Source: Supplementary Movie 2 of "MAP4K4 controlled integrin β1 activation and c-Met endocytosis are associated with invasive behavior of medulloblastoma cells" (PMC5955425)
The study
The authors alter the level or activity of MAP4K4, a Ser/Thr kinase, in cultured human medulloblastoma cells and examine actin, endocytosis, receptors, migration and invasion.

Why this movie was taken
It is one of a pair comparing wild-type and kinase-dead kinase. DAOY cells were transiently transfected with Lifeact-mCherry (red, marks F-actin) and, in this movie, EGFP-NIK D152N (green, kinase-dead mouse version of MAP4K4). Single panel, live confocal imaging, 63x objective. According to the methods, each frame is an average projection of six planes 0.34 µm apart, taken every 15 s for 15 min and played at 10 frames per second. The printed clock starts at 3 s and reads 0 s in the last frame, so it may not be reliable. Scale bar 20 µm.

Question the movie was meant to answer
Where are F-actin and the tagged kinase in the cell, and how do the cell edge and any intracellular structures behave over time?

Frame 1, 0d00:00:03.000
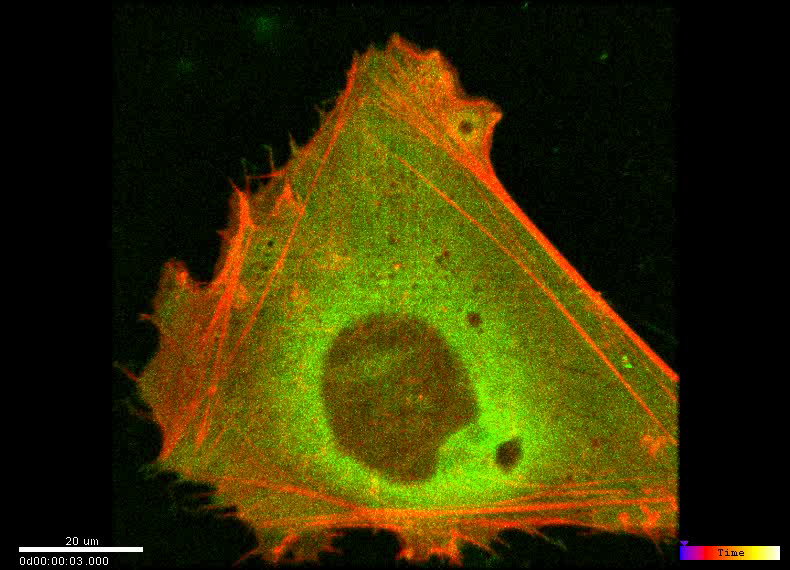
This medulloblastoma cell is well spread and held under tension, with contractile actin spanning its borders and thin, probably protrusive sheets at its edge. Lifeact-mCherry reports the F-actin: long straight bundles, most likely myosin-bearing stress fibres, run along the smooth, nearly straight flank and the opposite base, and shorter bundles converge near the lobed side. Outside them lie thin actin-rich lobes and spikes, which could be filopodia or retraction fibres left by a withdrawing edge; one frame cannot separate these.

In such cells, Arp2/3-driven branching pushes the membrane out while actomyosin pulls against adhesions, and turnover of both sets whether an edge advances. In other cells, MAP4K4 promotes focal-adhesion disassembly and phosphorylates ERM proteins and Arp2. The D152N kinase cannot phosphorylate its targets, so it may compete with the endogenous enzyme, and the movie asks how edge and vesicles behave in its presence.

The EGFP-tagged kinase is largely cytosolic and mostly excluded from the nucleus. It looks strongest around the nucleus, although greater cell thickness there would contribute, and it is not obviously enriched on stress fibres. Several round compartments exclude both markers, including a large one beside the nucleus and one in the apical protrusion; they are probably vacuoles or large endosomes, whose origin is still unknown.

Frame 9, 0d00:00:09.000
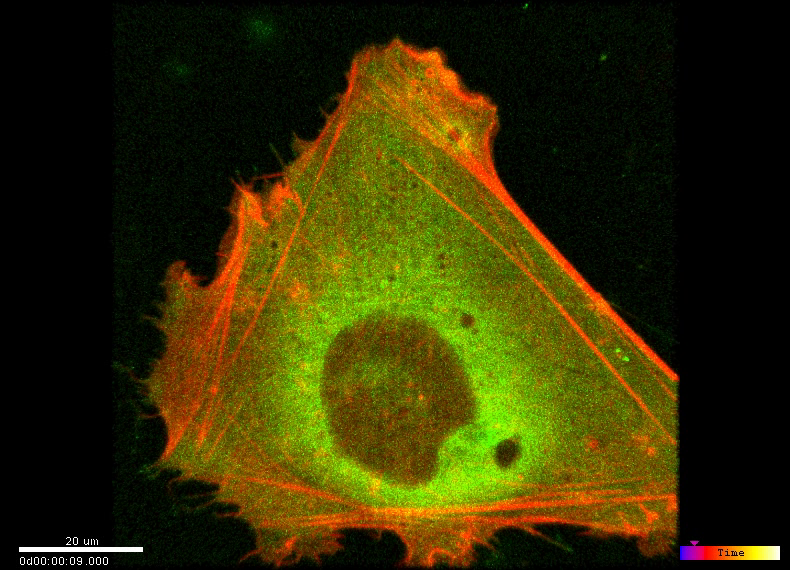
The cell remodels its thin margins while its contractile frame holds: the long stress fibres and the nucleus barely move, so tension across the cell is apparently steady. In the apical protrusion, the pointed corner rounds off and the notch beside it fills in, probably as branched actin assembles locally while the corner is drawn back. Just behind this ruffling edge an F-actin ring almost 2 µm across appears, possibly a closing macropinocytic cup or a small new vesicle. On the lobed side, F-actin gathers at the junction of converging bundles and the lower lobe's edge withdraws by about 2 µm, so some of its fine spikes are probably retraction fibres.

The apical compartment moves about 2 µm inward while Lifeact-mCherry condenses on one side of it and then over its centre. The space that excludes the kinase stays about 1.5 µm wide, so the compartment does not visibly lose volume. An actin patch on a macropinosome would fit, but its formation was not seen. The large perinuclear vacuole persists, and the kinase-dead protein keeps its cytosolic distribution.

The printed clock advances one second per frame; at 15 s per frame this took about a minute and a half.

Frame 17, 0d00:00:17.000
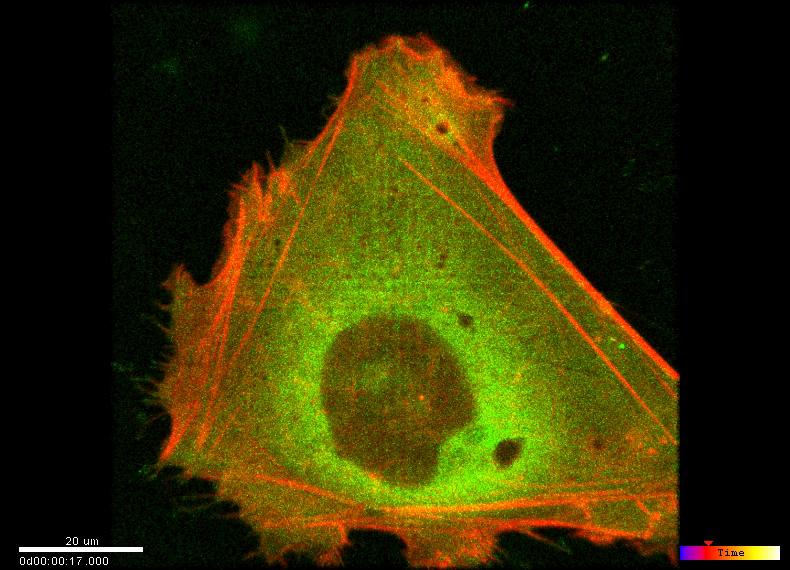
The cell's young compartments shed or close their actin here. The ring behind the apical ruffle narrows to a filled patch and then fades within about a minute, as a closing cup or collapsing coat would; no kinase-free lumen appears at that spot. Beside neighbouring actin patches, two small lumens under 1 µm wide become visible, and one is still clear at the end of the interval. The larger apical compartment loses its actin patch, shows its dark lumen again and moves about 2 µm further from the edge. Nearer the base, a Lifeact-positive spot likewise fades beside a dark lumen. Young macropinosomes in other cells emerge actin-coated from the base of ruffles and then lose that coat (PMC8590015), so the pattern fits, although fluid uptake is not reported here and focal drift could mimic parts of it.

The margins keep changing. The apical corner extends about 2 µm into an actin-rich point, probably by renewed polymerization. On the lobed side, the thin actin strand bridging the notch disappears and short bundles splay into spikes as that edge advances, while the lower lobe withdraws a further 1–3 µm.

The main stress fibres and nucleus hold position, and the kinase-dead protein stays cytosolic without evident accumulation on any compartment.

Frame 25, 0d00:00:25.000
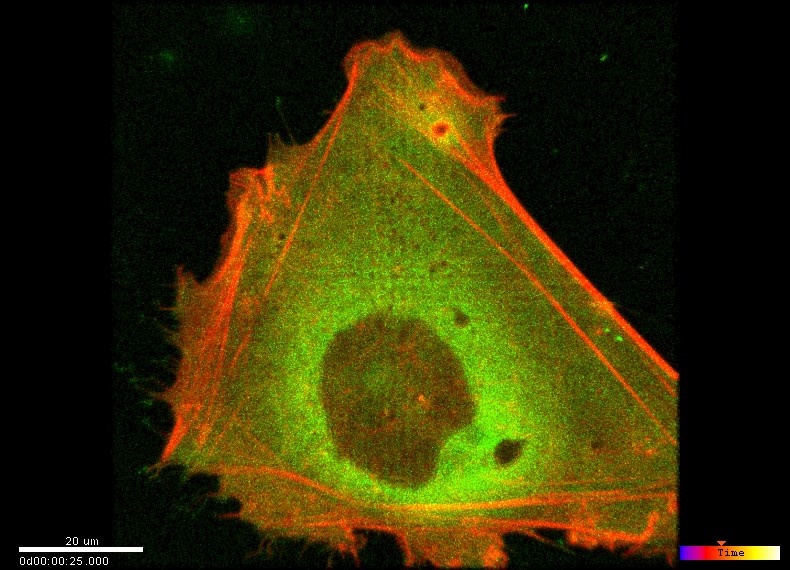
The apical compartment gains its first complete actin coat. Over about two minutes at the stated frame rate it stays almost stationary while Lifeact-mCherry, earlier only a one-sided patch, condenses into a bright ring around its lumen. This second assembly suggests that actin can return to the same membrane, as reported for some phagosomes and endosomes in other cells. New filaments probably nucleate at that membrane, where they could squeeze, reshape or propel it, though the movie has not shown which. A circular surface ruffle seen end-on remains possible. Kinase-dead protein also brightens in the surrounding cytoplasm, but local thickening could explain that as well as recruitment.

On the lobed side, discrete spikes of the upper lobe give way to a blunter actin-rich edge as the gaps between them fill, probably by branched assembly or by folding. The lower lobe meanwhile continues to draw back, by another 1–2 µm. The apical corner swells into a rounded lobe, then becomes spiky again, while the adjacent margin advances 1–2 µm. These local cycles leave the main stress fibres, nucleus and perinuclear vacuole essentially in place, apart from a shift below 1 µm in the inner basal bundle.

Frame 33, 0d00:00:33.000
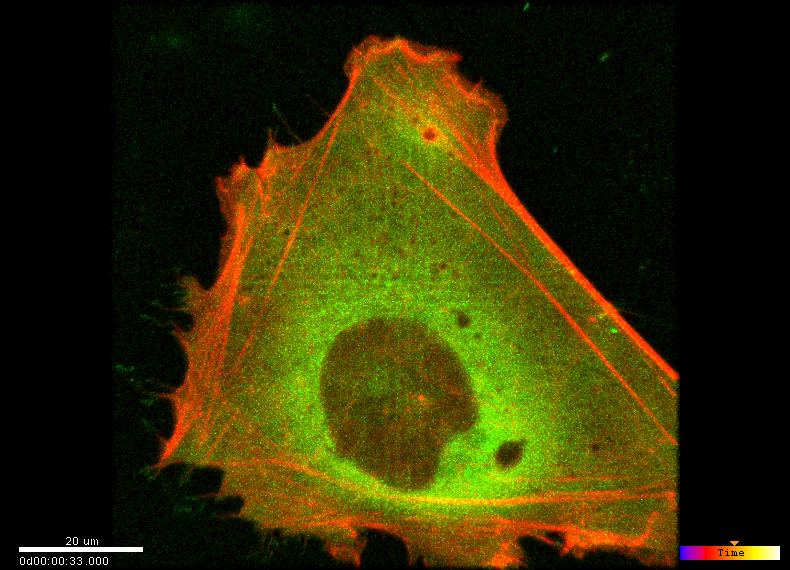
The actin-coated apical compartment starts travelling again. It moves about 2 µm inward with its ring, which becomes less even, while Lifeact-mCherry signal fills the lumen and then partly clears. The space that excludes the kinase stays about 1.5 µm wide, so the coat is not visibly squeezing it shut; tilt or focal drift could explain the filling. Movement with its coat suits an internal vesicle better than a circular surface ruffle. The surrounding kinase-dead signal moves along with it, so it is not a fixed thick patch; cytoplasm bulging around the vesicle still could explain it without recruitment.

The cell is now rebuilding its base as well. The inner basal stress-fibre bundle leaves the border and sweeps 1–2 µm toward the nucleus, while the ruffling margin beyond it advances by at least 2 µm, possibly because an adhesion holding the bundle has slipped.

The lobed side shows both advance and withdrawal. Its upper lobe pushes out about 2 µm and sprouts short spikes, probably through new polymerization. Below it, the edge retreats about 2 µm into concave arcs between points that stay put, as expected when contractile actin pulls membrane between surviving adhesions. The straight flank and nucleus hold.

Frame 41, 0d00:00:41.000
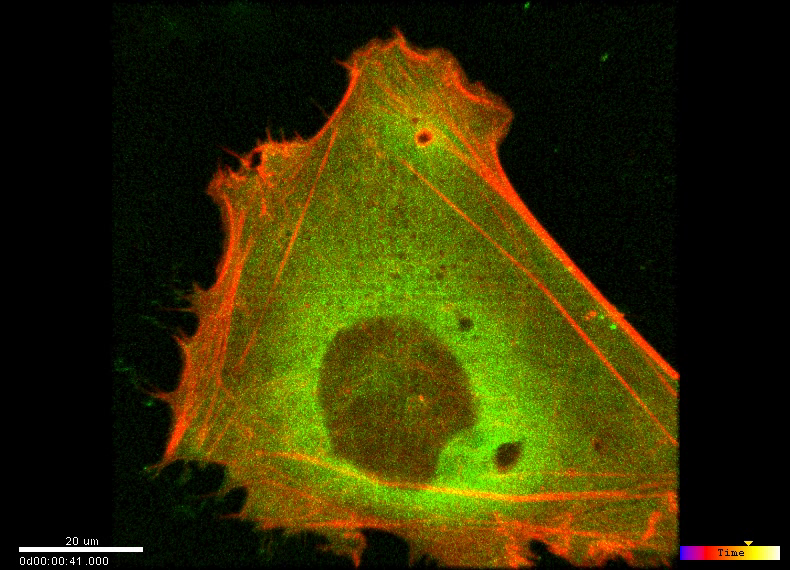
The cell draws its inner basal stress-fibre bundle about 2 µm further inward until it lies against the lower margin of the nucleus, while the basal border fibre stays where it was. The bundle swings more at its lateral end than near the opposite, trunk-side end, so it probably pivots on firm adhesions there as its lateral anchorage gives way; actin flow could also carry it.

On the lobed side the cell closes a notch by bridging it. Actin-rich spikes lengthen from the notch floor and its flanks, then an F-actin strand spans part of the mouth and leaves a small cell-free hole. The neighbouring margin advances about 1 µm and sprouts several spikes, so this strand was built by protrusion, probably by filopodia meeting or a folded edge, rather than left behind by retraction. The lower lobe, in contrast, has almost stopped withdrawing.

The apical vesicle slows, drifting only about 1 µm inward, and its lumen clears again while the Lifeact-mCherry ring persists, so a coat of actin is compatible with a stable lumen. Kinase-dead protein still surrounds it without forming a distinct coat. The apical ruffle spreads into a thinner scalloped edge with new spikes and a small outward gain.

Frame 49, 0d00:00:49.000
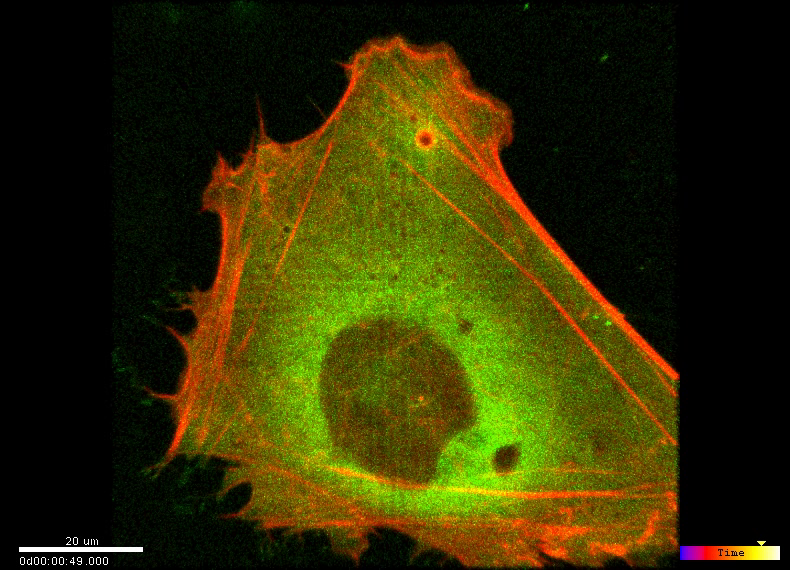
The cell partly seals the bridged notch. F-actin fills the small hole within about 45 s at the stated frame rate, probably through branched assembly or a membrane fold settling over it. A thinner strand then crosses the neighbouring gap, but it disappears within about a minute and leaves an open, shallow notch, so this margin closes by infilling in one place and fails to bridge in another. Beside it, one spike lengthens about 4 µm outward within a minute and a half while its base stays nearly fixed. That favours tip growth of a filopodium over a retraction fibre.

Withdrawal has moved from the lower lobe, whose edge is now almost still, to the corner between the lateral side and the base. There a second basal fibre peels from the border and moves about 1.5 µm inward, while the first bundle rests beside the nucleus. Tension therefore seems to be redistributed along the base, though no force is reported here.

The apical vesicle swings about 0.7 µm outward and back with little net travel. Its Lifeact-mCherry ring ends rounder, so its coat does not guarantee movement. Kinase-dead protein remains diffuse around it. The apical tip loses its point and becomes blunt.

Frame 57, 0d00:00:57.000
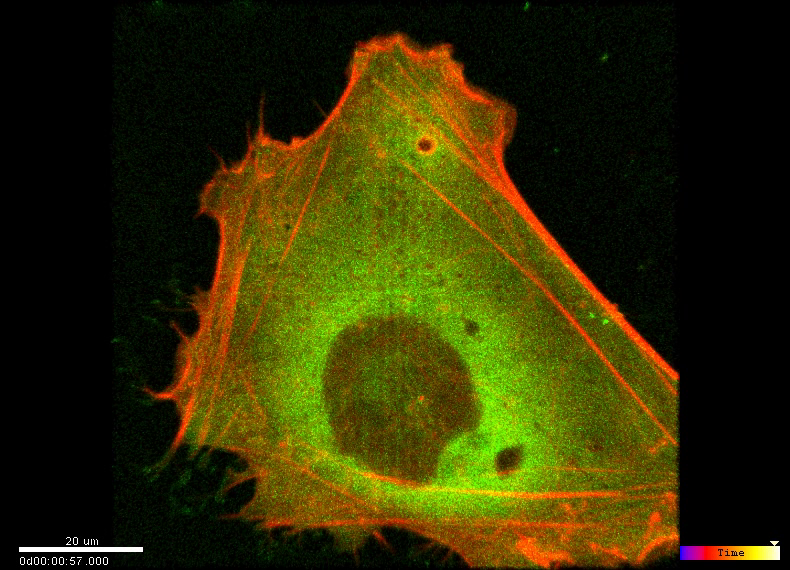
The cell pulls in its basal-lateral corner while extending other edges, so protrusion and retraction still run as separate local programmes. The corner withdraws by several micrometres and broad basal lobes beside it retreat to a smoother actin-lined arc, leaving thin spikes outside. Those spikes are probably retraction fibres, held by surviving adhesions as actomyosin draws membrane inward. Toward the trunk-side end of the base, ruffles instead fill the last narrow gap in the margin. The apical corner and upper lateral lobe gain up to about 1 µm, and the long lateral spike persists.

The second basal fibre moves about 2 µm further inward, and the older bundle beside the nucleus shortens from its lateral end, probably because that end has lost its anchorage or is disassembling. An inner lateral stress fibre varies in visibility along its lower half, which could be focus or turnover. The nucleus and nearby vacuoles stay within about 1 µm.

The apical vesicle moves about 1 µm inward early, then pauses. Its lumen darkens inside a thinner, less intense Lifeact-mCherry ring, suggesting partial coat loss or a small focal change. Kinase-dead protein remains diffuse.

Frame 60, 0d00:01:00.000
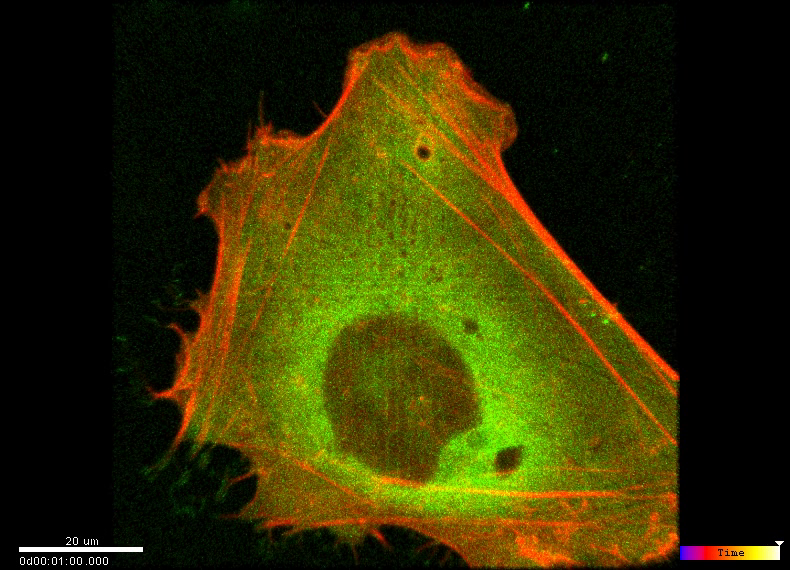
The apical vesicle slips out of its actin coat. Within about 45 s its dark lumen moves about 1 µm inward while the fainter Lifeact-mCherry ring stays behind on the tip-facing side, now enclosing cytoplasm that contains the kinase instead of a lumen. The lumen keeps only a thin actin rim and remains about 1.8 µm wide. In other cells, young macropinosomes are pushed through gaps in a dense actin coat and so escape it (PMC8590015); this sequence looks the same and makes a simple change of focus less likely. Squeezing by the coat, actin assembly behind the vesicle or motor-driven pulling could each supply the force. Kinase-dead protein remains diffuse around it.

At the basal-lateral corner, the cell body keeps withdrawing and leaves a narrow, still attached tail. At the apical edge, the cell briefly sharpens a corner, then smooths it as the scallops fill into a broader actin-rich margin, probably through branched assembly. Short spikes thicken at the base of the lateral filopodium. The straight flank, nucleus and perinuclear vacuole hold, so contraction and protrusion still act on separate parts of the periphery. One cell cannot tie these features to the mutant kinase.

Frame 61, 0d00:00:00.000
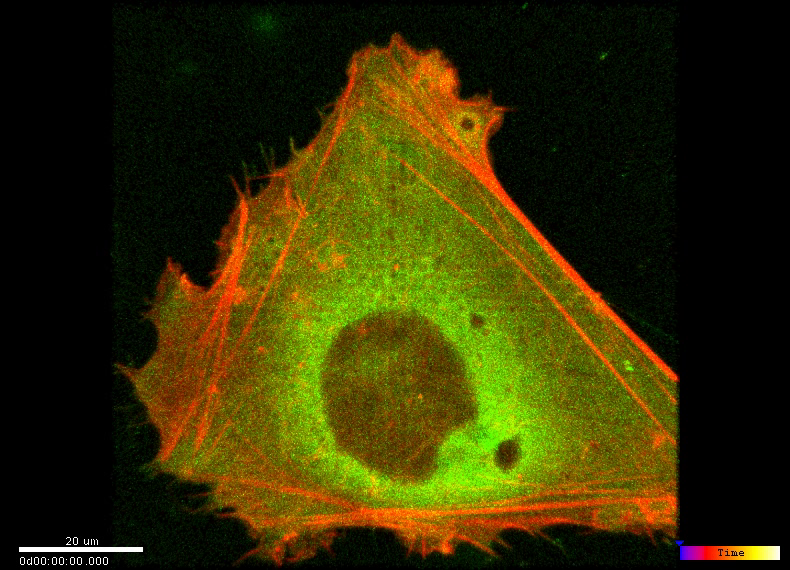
The cell has not suddenly reversed its remodelling: the clock returns to zero, and the vesicle and outline match the early state, so this is the starting time point shown last. Read as start to finish, the comparison gives the net result.

The cell redistributed its margin with little change in area. The lower lateral lobe and the basal-lateral corner withdrew by about 6 µm or more, while the upper lateral lobe, the apical notch and the trunk-side basal margin gained ground; the spread area within the field changed by less than about 1%. Elongated EGFP-positive, Lifeact-poor traces lie outside the withdrawn edge, probably retraction fibres or membrane remnants, supporting adhesion-anchored retraction.

The apical vesicle travelled about 8 µm inward, and its lumen is slightly wider at the end (about 1.8 µm against 1.5 µm). Inward transport fits a macropinosome, though its formation remains unseen.

The straight flank and nucleus barely moved, but the inner basal bundle swung 3–6 µm inward to the nuclear margin along most of its length and a second basal fibre followed, so the contractile frame was stable on one side only. Kinase-dead protein stayed mainly cytosolic; this single cell cannot show what losing kinase activity does.

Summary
This spread medulloblastoma cell keeps its straight flank under stress fibres while it moves its margin elsewhere with almost no change in visible area. The clock advances one second per 15 s frame, so 3–60 s is roughly 14 minutes; the closing 0 s frame is the starting state, and the opening frame repeats the 3 s state.

The lower lateral lobe withdraws by about 6 µm, nearly all of it by 33–41 s, forming concave arcs between persistent points. Withdrawal then shifts to the basal-lateral corner (41–60 s). Actomyosin probably pulls membrane between surviving adhesions. The upper lateral lobe gains similar ground, mainly from 25 s; one hole in its notch fills by 44 s, while an adjoining strand is lost. The trunk-side basal margin also advances. The inner basal bundle swings 3–6 µm inward along most of its length, fastest at 25–41 s, to lie against the nucleus, and a second basal fibre follows.

A vesicle in the apical protrusion moves about 8 µm inward in steps. It carries an actin patch at 7–11 s and a full ring from about 20 to 57 s, then leaves the ring behind at 59–60 s. Its lumen stays 1.5–1.8 µm wide. Smaller actin-ringed and dark-centred structures appear behind the apical ruffle at 7–15 s. The kinase-dead protein stays mainly cytosolic.

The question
The movie answers this well for position and behaviour. F-actin lies in stress fibres, ruffles, spikes and a changing ring around the apical vesicle, clearest at 25–53 s. EGFP-NIK D152N is mainly cytosolic, strongest around the nucleus and mostly excluded from it; cell thickness may contribute. It forms no evident coat on stress fibres, edge or vesicle, although a few bright puncta near the straight flank could carry it. Compare 3, 33 and 60 s for retraction and advance side by side.

The companion movie, probably the wild-type kinase, also shows cytosolic, nucleus-excluded EGFP. That cell ruffles strongly along one side, draws in its rear and loses about 40% of its spread area, leaving a fan of fibres. With the same constructs in DAOY cells, lamellipodial actin dynamics were reported as higher with wild-type and blunted with kinase-dead kinase (PMC4302160). The contrast fits, but one cell of each cannot show what kinase activity contributes.

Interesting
1. The apical vesicle keeps an actin ring for about nine minutes, then its lumen slips out and leaves the ring behind (58–60 s). In other cells young macropinosomes escape their coat through gaps (PMC8590015). I am confident of the exit, less of the vesicle's identity and of what drives it. Test with dextran loading, endosome markers such as Phafin2, fast volumetric imaging and Arp2/3 inhibition, comparing ring lifetime with wild-type kinase.

2. The EGFP-bright puncta near the straight flank shift steadily about 8 µm toward the apex between 3 and 57 s, while specks outside the cell stay put. They could be kinase-bearing vesicles, aggregates, autofluorescent bodies or surface particles carried by cortical flow. Movement is clear; identity is uncertain. Test with EGFP alone, untransfected cells, endosome and lysosome markers, and surface beads.

3. EGFP-positive, Lifeact-poor traces remain outside the withdrawn edges (41–60 s). Similar, more extensive traces trail the companion cell, so they are not peculiar to the mutant and are probably cell remnants. In carcinoma clusters, inhibiting MAP4K4 reduced the number and length of retraction fibres (PMC10300198). Test with membrane dye, integrin and migrasome markers, counting fibres per retracted length in many cells of each genotype and EGFP-only controls.

